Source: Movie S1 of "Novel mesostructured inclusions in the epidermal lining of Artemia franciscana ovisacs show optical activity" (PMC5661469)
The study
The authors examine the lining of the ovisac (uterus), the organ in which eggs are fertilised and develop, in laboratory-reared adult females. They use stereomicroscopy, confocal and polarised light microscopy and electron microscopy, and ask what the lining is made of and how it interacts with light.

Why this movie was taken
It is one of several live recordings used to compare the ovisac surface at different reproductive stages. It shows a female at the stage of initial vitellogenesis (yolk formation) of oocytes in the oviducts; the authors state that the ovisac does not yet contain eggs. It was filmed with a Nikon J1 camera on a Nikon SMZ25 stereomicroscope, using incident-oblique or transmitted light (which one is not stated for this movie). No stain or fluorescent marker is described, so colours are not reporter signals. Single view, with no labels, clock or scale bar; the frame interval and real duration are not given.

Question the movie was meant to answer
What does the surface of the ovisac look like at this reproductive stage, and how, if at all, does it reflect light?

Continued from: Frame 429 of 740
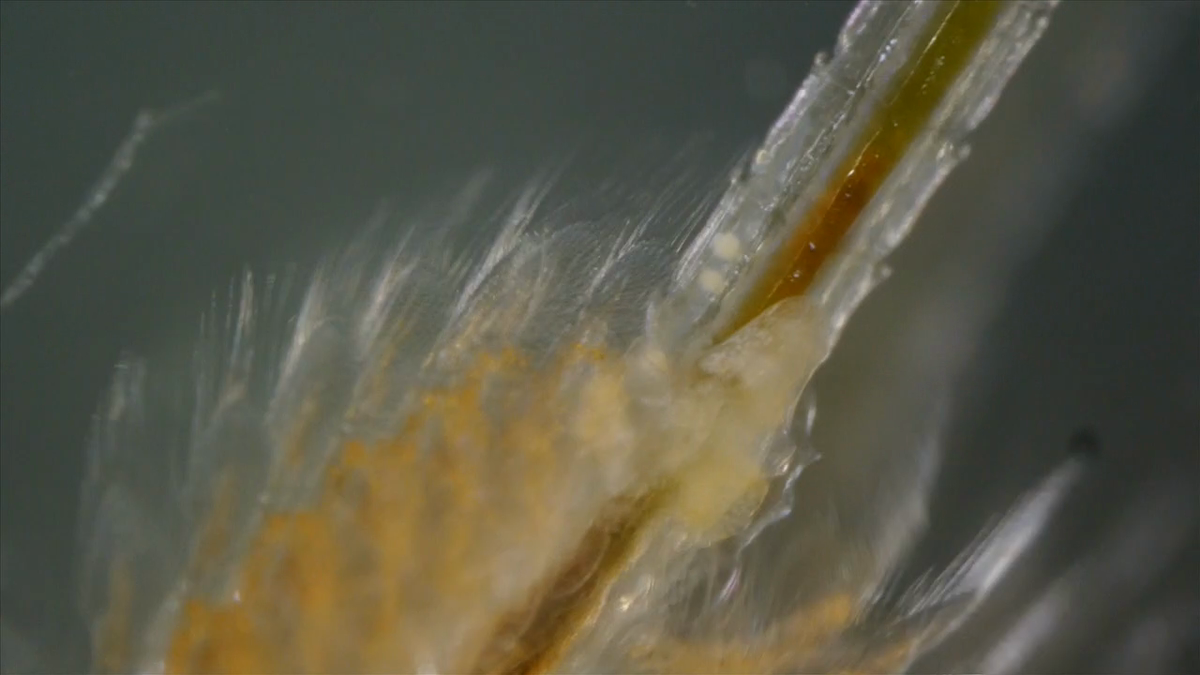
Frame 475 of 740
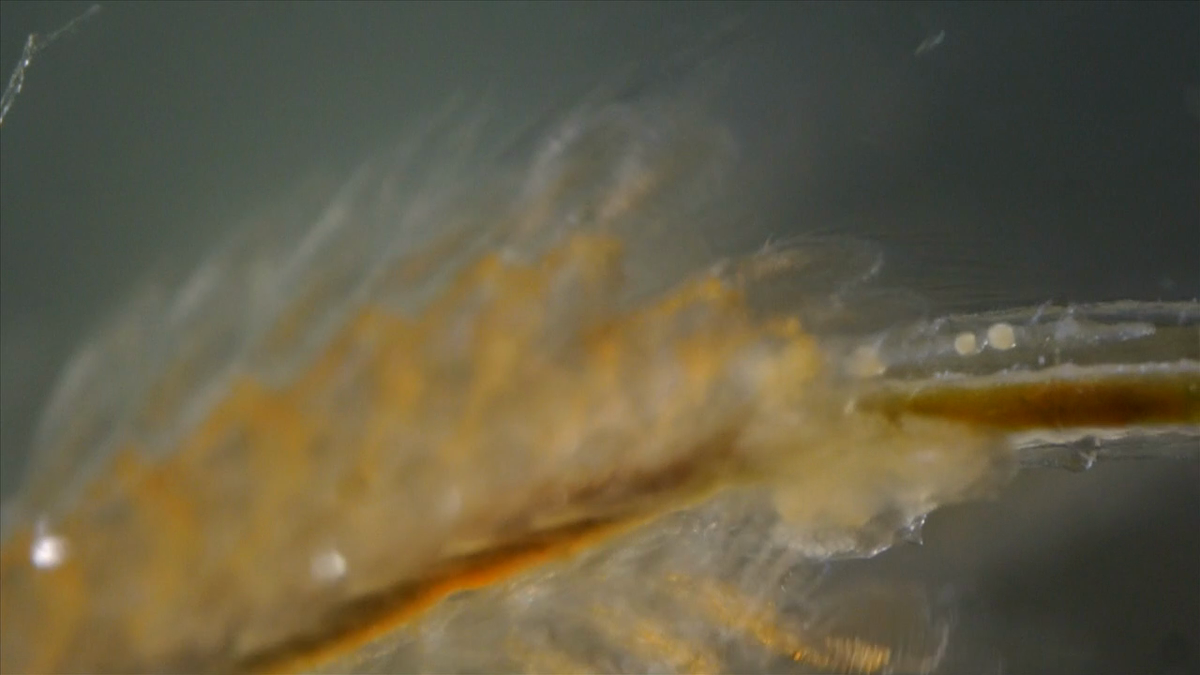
The female reverses her trunk bend again, this time by swinging the abdomen much farther than the thorax. It starts angled slightly away from the ovisac side and ends bent clearly toward it, advancing about fifty degrees in uneven steps while the limbs complete about five beats. The steps keep roughly to the limb rhythm, so recoil from each stroke probably sets their timing; the lasting change at the genital segments still suggests that abdominal flexor muscles contract as well.

The side-on view shows the two abdominal bodies as smooth spheres, the forward one smaller, in clear space beside the gut. A paler third and a yellowish group continue their line toward the genital segments, strengthening the case for oocytes along one ovary and oviduct. The abdominal food column tapers beside the pouch, but its contents show no clear transport.

The pouch keeps its lobed yellowish tissue under toothed cuticle, matte except for edge glints, with no egg mass. Strong thoracic spots appear at roughly segmental spacing, then weaken unevenly, as turning cuticle would produce.

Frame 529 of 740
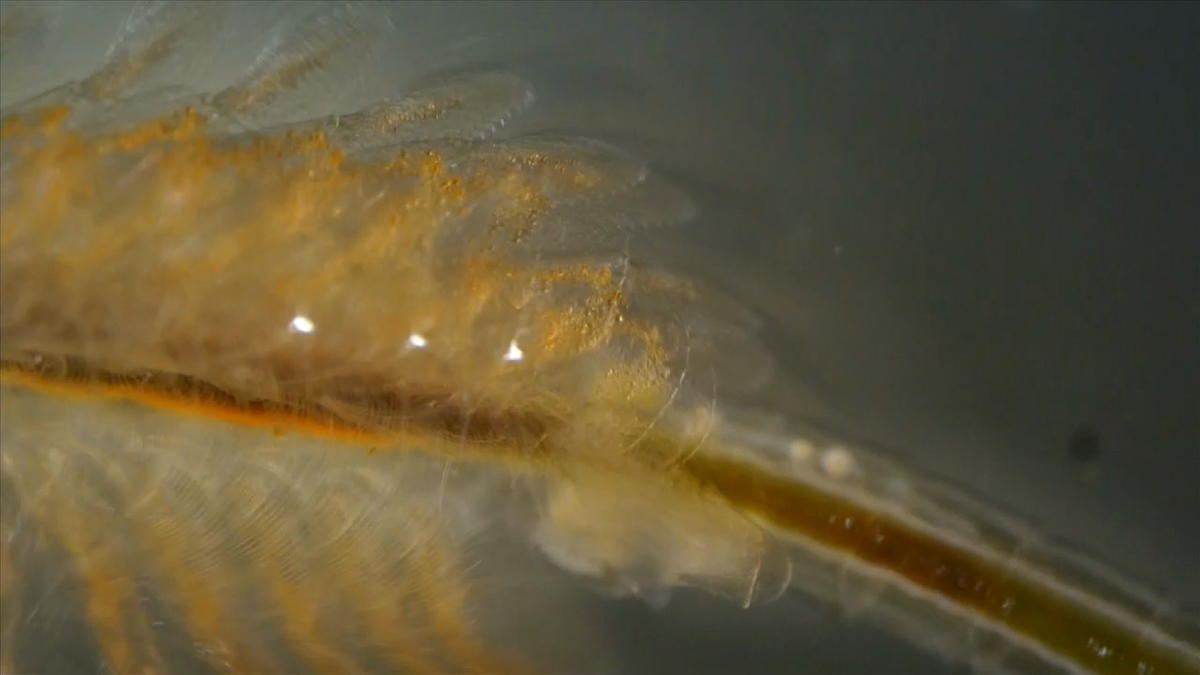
The female swings her abdomen toward the ovisac side while her head end turns the opposite way, away from it, over about six limb beats. The abdomen first nearly straightens, then bends back toward the pouch; the thorax turns as well, and the bend deepens again at the end. Such a turn fits thrust from limbs set on the ovisac side of the trunk, probably with abdominal flexion adding to it.

Focus now reaches the far-side limbs, where the orange resolves into clusters of separate granules. This supports my guess of storage cells, probably holding carotenoid-rich lipid droplets.

Three glints sharpen from blurred discs, then keep one-per-segment spacing as the thorax turns. Focus, not pose alone, therefore explains some of their earlier flaring; small cuticular bumps fit best, though a repeated tissue reflector is not excluded.

The pouch stays matte without an egg mass. Its pale tissue tapers into the clear, rounded rear cap as the toothed edge recedes, probably through roll. The two abdominal spheres and gut contents hold station.

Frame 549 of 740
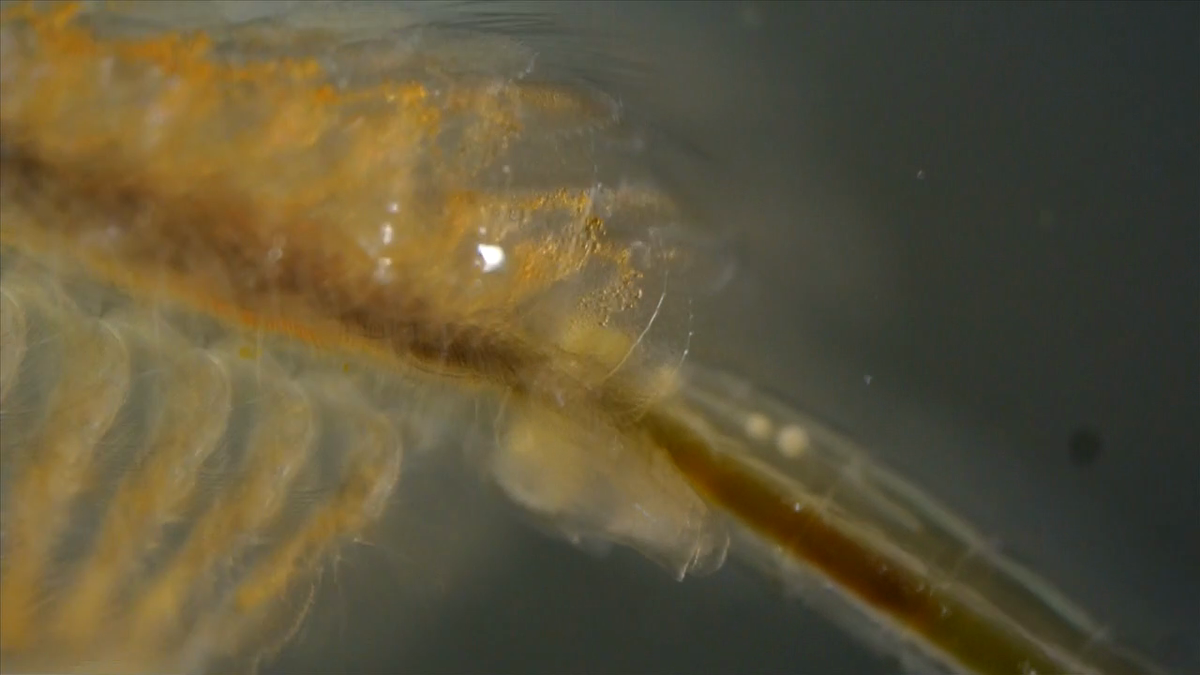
The female's limbs beat steadily, through about two full cycles. Limbs on the ovisac side curl forward, sweep back with setae trailing beside the pouch, return and repeat at nearly even intervals.

The thoracic glints follow this beat. Three small, evenly spaced points recur when these limbs are swept back, whereas fewer, broader flashes accompany the forward curl. That ties them to limb or limb-base cuticle tilting with each stroke, revising my emphasis on focus and weakening the case for a fixed tissue reflector. The orange strip beside the dark tract also sharpens on each back-sweep and dims between, probably as limb bases uncover and cover the food groove.

The trunk bend toward the ovisac first eases, then deepens as abdomen and thorax turn, consistent with another flexion bout, with recoil from the strokes probably contributing. The pouch stays matte and free of an egg mass; its rear cap comes back into view without clear contraction.

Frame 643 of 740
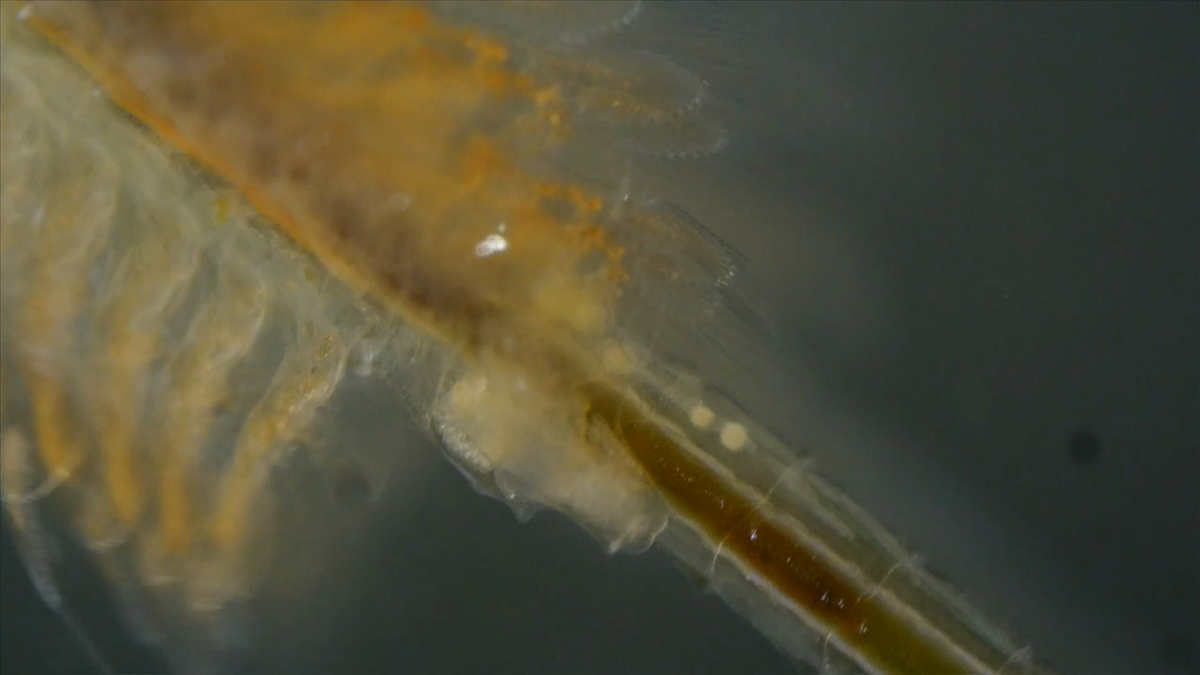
The female keeps swimming while her bend toward the ovisac side eases, returns sharply late on, then releases, leaving thorax and abdomen almost in line. That late bend and release fit a brief bout of abdominal flexion during the continuing turn.

The limbs in front of the ovisac alternately spread toward the head and gather their tips behind. At the rhythm seen just before, this probably represents about nine beats. In one pose the forward limb reaches headward while those nearer the pouch still trail back, my clearest evidence of a metachronal wave. In *Artemia*, such widening and narrowing of the spaces between limbs draws water in and expels it, combining thrust with feeding.

The ovisac ends with its front margin sharply focused: pale, bright granules crowd beneath toothed cuticle. They could belong to lining cells or shell gland, and may scatter more light locally than "matte" implied. No egg mass or clear contraction appears. The abdominal spheres and gut colour boundary hold position, while the thoracic glints vary from pose to pose.

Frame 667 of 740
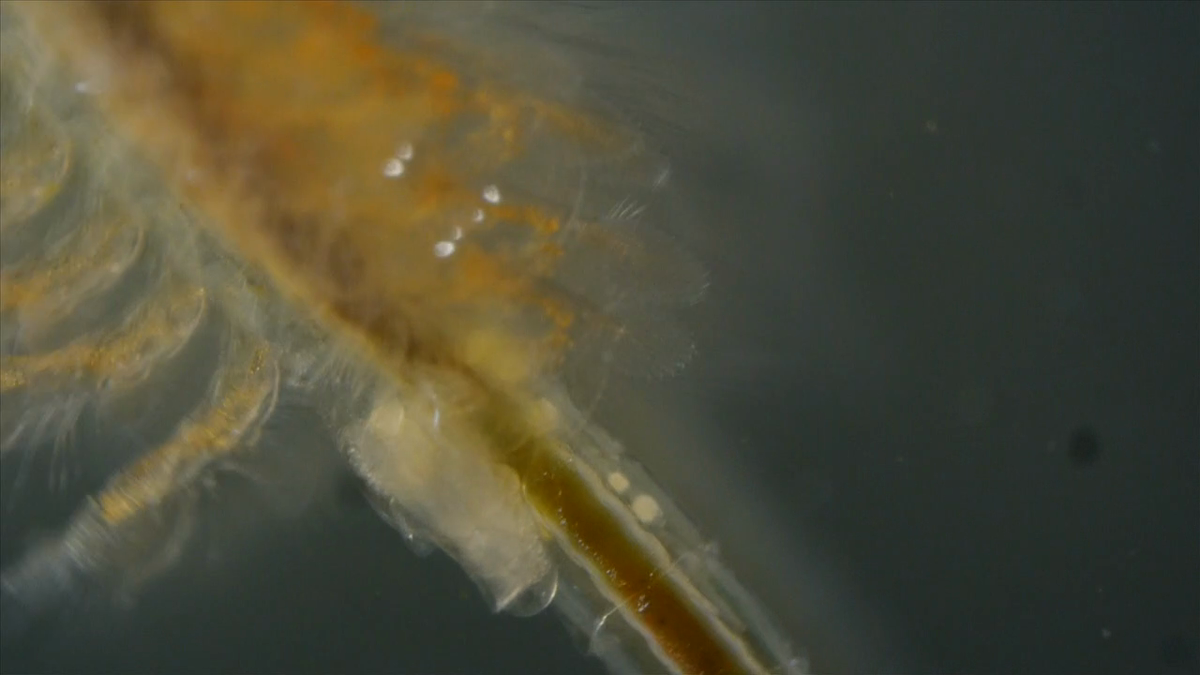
The female drives roughly two more limb beats, and her limb order now gives the wave a direction. From a headward reach, the limb nearest the ovisac starts back while those ahead still point toward the head; all then trail or gather behind before reaching headward again. Beats therefore probably spread from rear to front, as known in *Artemia*, though the sampling is sparse for so fast a rhythm.

Her trunk rocks with the strokes while turning: the abdomen tends to swing away from the ovisac side on the back-sweep and return on the reach, as recoil from limb thrust would produce. The orange strip again sharpens on back-sweeps. The glints do not keep the pairing I described: a single flash now marks back-sweeps and several small points the reach, so roll must matter too.

The ovisac ends longer and slimmer, its clear rear cap exposed, probably through roll. Its pale tissue stays diffuse, without an egg mass.

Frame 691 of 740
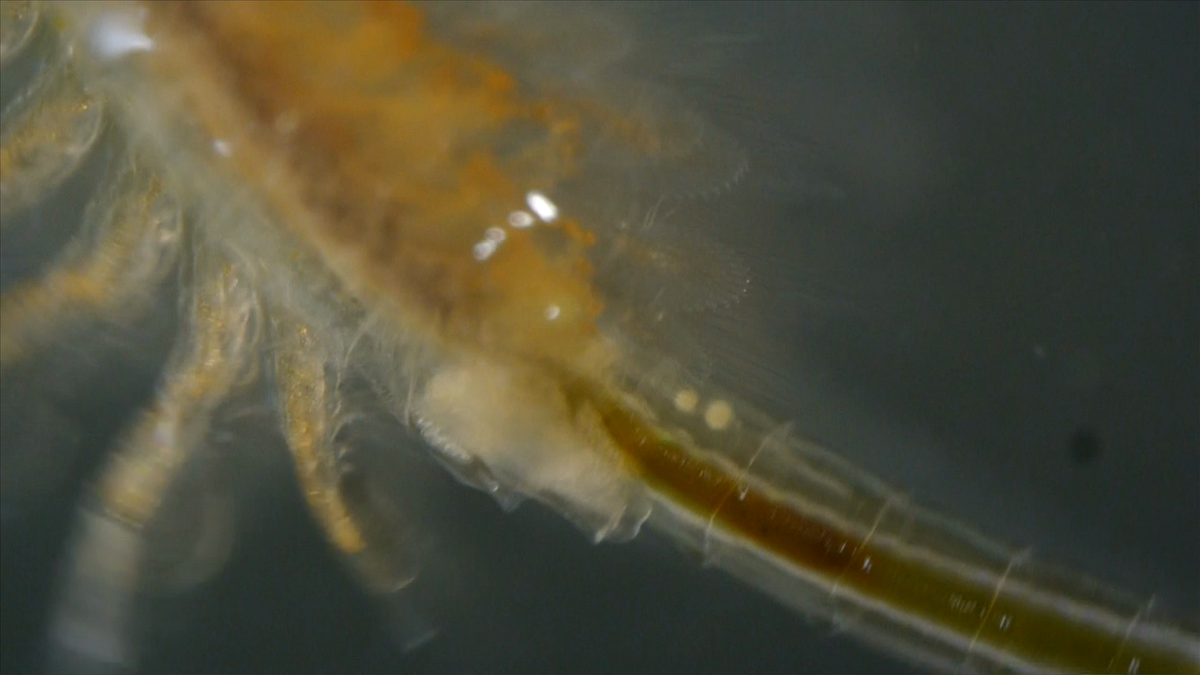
The female now bends her abdomen away from the ovisac side while her limbs keep beating. Her abdomen first rocks out and back with the beat, then swings outward over the last strokes until it forms a smooth curve behind the genital segments, with the thorax turning little. A curve spread over several segments points to trunk muscles contracting rather than recoil alone, probably for steering.

The limbs complete about two more beats, and three times the one nearest the ovisac starts back first. At the end it trails behind, its neighbour hangs midway and the next still points headward, strengthening the case for a rear-to-front wave.

The swing reveals green gut contents behind the brown stretch, so the brown is one portion of food between greener ones, not the start of a single colour change.

The pouch ends shorter, with its round cap indistinct and toothed cuticle sharp; roll or contraction could explain this. Its tissue stays diffusely pale, without an egg mass.

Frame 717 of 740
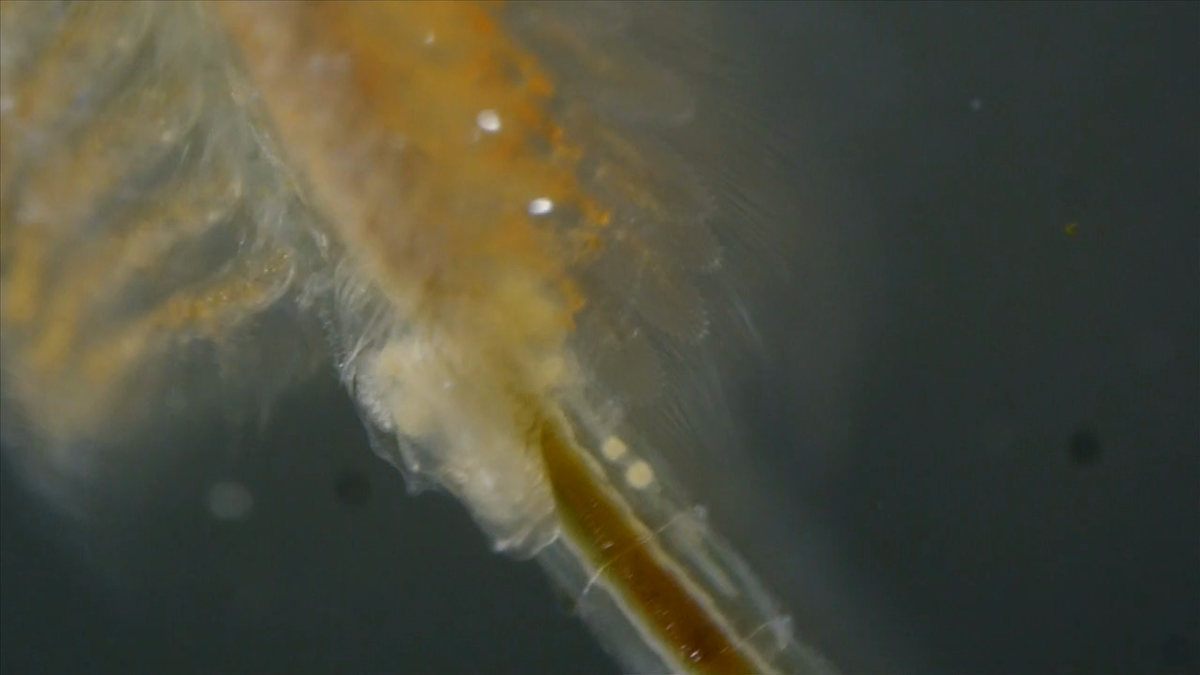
The female now releases the outward bend of her abdomen. It rocks with two limb beats, then swings sharply toward the ovisac side while the thorax turns less, leaving the two closer to line. The rocking fits recoil, but the larger final swing suggests outer trunk muscles relaxing or opposing flexors contracting.

Over roughly two and a half beats, the limbs reach headward, sweep back with the one nearest the pouch leading, then gather with tips curved and trailing. Limbs folding this way probably meet less drag on the return, so the gathered poses I called back-sweeps likely include early recovery. The orange strip sharpens in these poses, while the thoracic glints nearly vanish.

The turn leaves the pouch longer and slimmer, its pale tissue in rounded, brighter lobes under toothed cuticle. Gland or oocytes remain possible. The tissue still scatters diffusely, with no egg mass, and the two abdominal spheres hold station behind a paler third body.

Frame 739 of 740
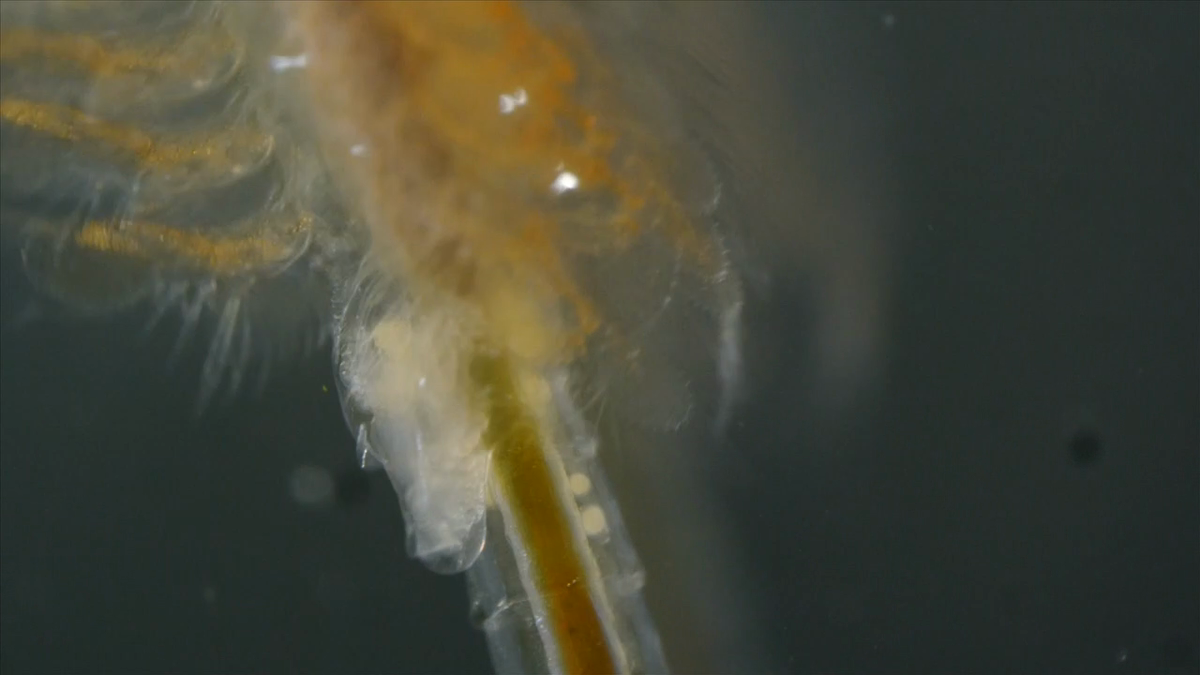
The female ends the movie still swimming: her limbs complete about two beats, and her trunk straightens further. Twice the limbs gather beside the thorax, then extend outward with setae pointing rearward. The abdomen swings out as they sweep back and returns toward the ovisac side as they extend, supporting recoil. The last return goes furthest, suggesting that trunk muscles add to it.

The pouch looks longer and slimmer, its cap clear of the abdomen, at both extensions and shorter in between. That match favours trunk posture over independent contraction. The orange strip again sharpens when the limbs gather.

The gut now shows a broad green column reaching forward beneath genital tissue, so the taper I described earlier was probably overlap rather than a narrow gut. The two abdominal spheres have not visibly moved along it.

Across the movie, the pouch scatters light diffusely from pale, lobed tissue, with sharp glints mainly at its cuticle and no egg mass. Whether the lobes are oocytes or shell gland remains unresolved.

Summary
The female carries a largely empty brood pouch while she swims, using limb strokes for thrust and trunk muscles for steering. In *Artemia*, ovaries beside the gut supply oocytes to the oviducts for yolk loading, before they enter the pouch for fertilisation and development. No egg mass appears in the pouch whenever it is in view (frames 1–739; it is mostly out of view around 377–385).

Her limbs beat throughout, once every nine to ten frames, or nearly eighty beats in all. The limb nearest the pouch leads each back-sweep (clearest at 627–717), which supports a rear-to-front wave. In other work, this beat also drives feeding. Her abdomen rocks about ten to fifteen degrees with each beat, probably as recoil. Over the movie she turns a little more than a full circle in one sense, her head moving away from the ovisac side, with a near pause at 240–315 and only slow turning after about 560. Off-centre thrust from limbs on the ovisac side probably drives this, assuming the dish was still. Trunk bends are added: toward the ovisac by 223, away by 317, toward it at 475–549, nearly straight by 643, away by 691, then straighter by 739. Abdominal muscles probably add to limb recoil.

The pouch keeps pale, yellowish lobes beneath clear cuticle; they could be oviduct oocytes or shell gland. Its apparent lengthening and shortening tracks posture and roll, giving no clear evidence of contraction. Real durations are unknown.

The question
The movie answers partly. At this stage the ovisac looks like a pale, translucent hump with yellowish lobes, a clear, locally toothed cuticle and a rounded rear cap (frames 1, 171, 643, 739). Its tissue returns diffuse, whitish light in every visible pose, with bright granules at the front margin at 643. Sharp glints lie mainly along the cuticle, including a small tinted one near the front at 397–405. I see no broad mirror-like or iridescent sheet, and no field of glittering flakes. The contrast is strong with the authors' recording of a female holding her first eggs: there the pouch carries tens of sharp, often tinted points in each sampled area, against none to three here. Another female filmed before egg entry, held by a male, also shows a whitish pouch without flakes. Light and magnification differ between these films, and each shows a single female. The strongest flashes here come from the thorax. Unstated lighting, colour fringing, defocus and lack of polarised views leave weak or angle-dependent reflection unresolved, and the lining cannot be separated from gland or cuticle.

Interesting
Two smooth, unequal spheres keep their places beside the abdominal gut (frames 1–739), with paler bodies ahead in some views. They could be a few oocytes enlarging within one ovary while neighbours remain small. The female held by a male carries a row of similar pale bodies in the same place, and *Artemia* eggs lose their transparency as yolk accumulates (PMC10645507), so I am fairly confident. Tracking them for hours with a lipid dye and confocal imaging would show growth, transfer or static storage cells.

A brown stretch of gut contents lies between greener portions (clearest at 691) and shows no clear transport. It could record a change of food or locally altered algal pigment. My confidence in the cause is low. Timed meals of differently labelled algae would distinguish these.

The limbs hold orange material, resolved as granules by 529 and as strands in limb cores at 739. These could be carotenoid-rich lipid stores available for yolk. I am fairly sure of the granules, but their role is a guess. Raman imaging would identify the pigment; following labelled carotenoids through a brood cycle would test transfer to oocytes.

